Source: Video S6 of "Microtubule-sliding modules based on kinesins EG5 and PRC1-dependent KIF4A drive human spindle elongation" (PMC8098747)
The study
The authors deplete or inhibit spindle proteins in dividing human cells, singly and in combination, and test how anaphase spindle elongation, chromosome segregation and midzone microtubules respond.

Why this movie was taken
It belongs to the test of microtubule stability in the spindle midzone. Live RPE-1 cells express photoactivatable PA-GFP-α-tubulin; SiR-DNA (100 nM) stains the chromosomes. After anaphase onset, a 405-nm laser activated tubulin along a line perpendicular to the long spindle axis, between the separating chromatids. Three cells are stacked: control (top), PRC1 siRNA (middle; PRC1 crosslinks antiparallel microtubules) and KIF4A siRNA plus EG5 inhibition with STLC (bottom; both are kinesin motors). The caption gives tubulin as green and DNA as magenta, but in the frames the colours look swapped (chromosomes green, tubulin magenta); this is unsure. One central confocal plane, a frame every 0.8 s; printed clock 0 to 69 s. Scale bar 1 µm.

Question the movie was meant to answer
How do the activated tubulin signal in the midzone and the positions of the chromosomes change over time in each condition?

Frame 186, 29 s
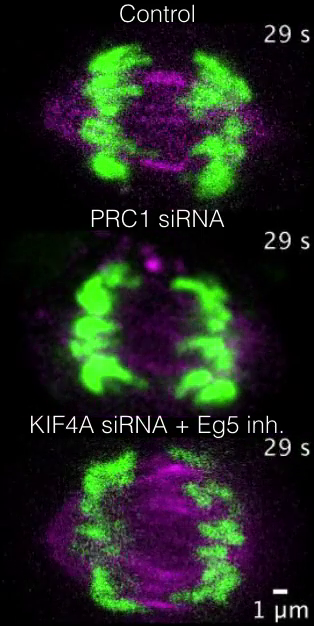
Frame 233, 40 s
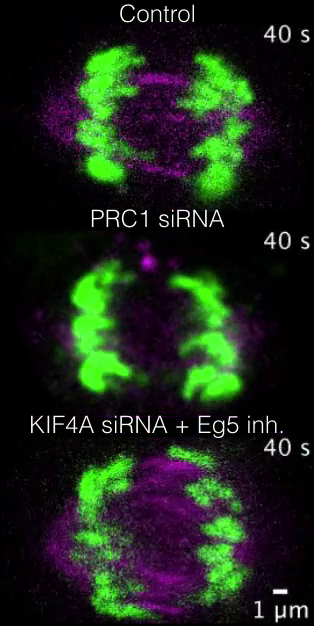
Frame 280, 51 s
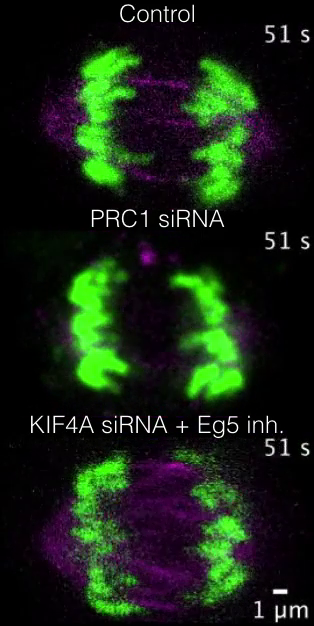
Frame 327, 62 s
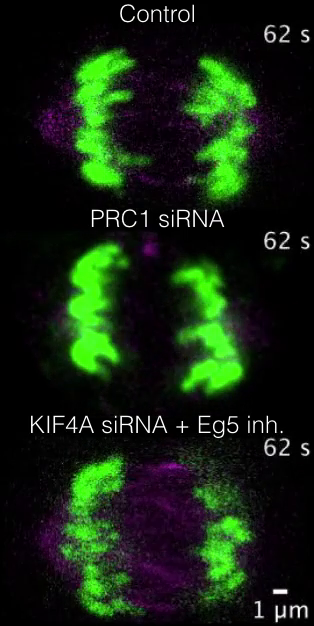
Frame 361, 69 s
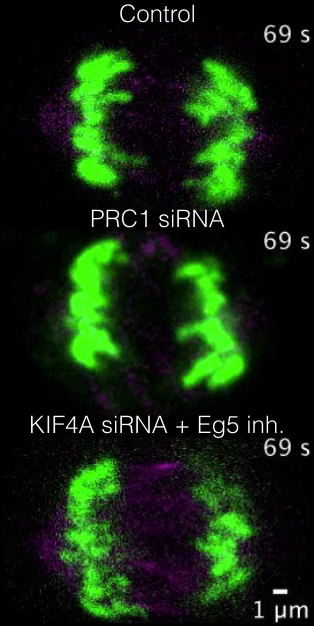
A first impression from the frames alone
Chromosomes separate at near-control distance while the midzone mark does not split. Seen: the upper tubulin mark stays a single peak to the end, whereas both outer control marks become two. Yet the notes put total chromosome separation at 2.5–3.2 µm here against about 2.9 µm in the control. Known: chromosomes can separate by kinetochore-fibre shortening as well as by spindle elongation. Inference: segregation here is uncoupled from bridging-microtubule sliding, and kinetochore-fibre shortening or cortical pulling makes up the difference, perhaps more than in the control. Focus drift makes the distance uncertain.

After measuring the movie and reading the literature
Chromosomes part although midzone microtubules barely slide
In the one cell shown without KIF4A and with EG5 blocked, the chromosome sets still moved apart, more slowly than control for the first half minute and at control speed after it, while its brightest marked midzone bundle stayed in one piece; the ordinary pulling of chromosomes towards the poles, which the paper reports, probably gives more than half of the later movement.

Sister chromosomes part in two ways: they are drawn to the poles, or the spindle lengthens and carries the poles apart. The note says that in a KIF4A-depleted, EG5-inhibited cell the chromosomes separate about as far as in the control although the midzone mark never splits, and infers that fibre shortening or cortical pulling makes up the difference.

What went against it comes first. The paper plots what looks like this very cell at about 1 µm/min over 30 s, against about 4 for its control. In the other marked cell of this treatment (Video S7, mmc8) the mark stays short but the chromosomes separate well below control. And the poles of this cell, measured with a method checked on a known shift, move apart by 0.32-0.57 µm between 26 and 57 s, hardly less than the control's 0.49-0.59 µm. I withdraw my earlier contrast in pole separation.

What holds: in one treated cell, the bright upper bundle keeps one peak near 173 px, while both outer control bundles split in two. The two lower bundles drift mostly as single dim ridges and a second upper one is ambiguous. The chromosomes end 80-110% as far apart as in the control, depending on the measure. They do so after a slow start: 1.3 against 2.1 µm/min at 15-30 s, then about 2.2 against 1.9 at 30-58 s.

Of the 1.16 µm gained at 26-57 s, the poles account for less than half, leaving 0.6-0.84 µm of chromosome-to-pole approach by subtraction (0.44-0.54 µm in the control). That is seen as positions only; fibre shortening is inferred. The direct picture is Video S4 (mmc5), one cell: kinetochore sets go from 47 to 128 px apart while centrosome markers stay at 227-234 px. An excess over control is not established, and the paper's population shows slower poleward motion. Cortical pulling, residual EG5 activity and weak sliding in dim bundles all remain possible for the pole part and cannot be tested here.

The general point is in the source paper: elongation and sliding are reduced 'despite poleward chromosome motion', with Figs 3A, 5E, 7C, S3 and S7 plotting the parts and S5H showing stills. Plk1 inhibition is an older case of anaphase A without B. What is left is a late recovery in one drifting, single-plane cell. Score low.

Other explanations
1. Near-equality comes partly from measure and end point. For: measures give 2.3, 2.4 and 3.3 µm; early rates are about 60-70% of control; exemplar dot about 1 v 4 µm/min. Against: no end value is below about 80%. About 60% that it inflates the claim.
2. Residual elongation with partial EG5 block or STLC timing. For: pole gain 0.32-0.57 µm in about 31 s (0.6-1.1 µm/min) is above the published condition mean of 0.35 µm/min; the supplement notes some elongation when STLC is added in anaphase. Against: the bright mark does not split. About 35% as a real contributor.
3. Weak or out-of-plane sliding. For: ambiguous second upper bundle; published sliding is not zero (about 0.9 µm/min, read from Fig 7B). Against: brightest bundle stays single. About 30% as a contributor.
4. Cortical pulling. For: poles part while the bright mark stays single. Against: most pole gain is on one side (left about -4 to -5, right +0.5 to +3.7 px) and whole-cell drift moves the left cone by up to +4 px at 35 s; no astral or cortical marker. Untested; about 15% as a contributor, under 10% as main driver.
5. Bleaching hiding a split. Control dims too and still shows one. About 5%.

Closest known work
Nearest opened: PMC8098747, the source: same cell and condition; reports blocked sliding with residual poleward motion, and segregation clearly slower on average. Left as new: only the late recovery of separation in one cell, not a finding by itself.
PMC1853238 (opened, passages): Plk1 inhibition blocks anaphase B with anaphase A unaffected; same uncoupling, different perturbation, no midzone mark.
PMC5372008 (opened, passages): review; A and B are distinct, human A about one third flux.
PMC12621997 (not opened; abstract): A/B coordination in C. elegans.
PMC5845649 (not opened; abstract): k-fibres linked to interpolar bundles.

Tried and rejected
Mask centroids: distorted by flash haze and defocus. Inner edges: noisy. Pole registration with wrap-around: returned about 0 in both cells, an artefact of the window edge (inferred), replaced by no-wrap registration checked on a known shift. Pole edges before 20 s: poles not yet labelled. PRC1 poles: poor correlation. My first reading that the poles barely separate compared with control: withdrawn after a check. 3D poles, kinetochore markers and cortical tests cannot be run on this movie.

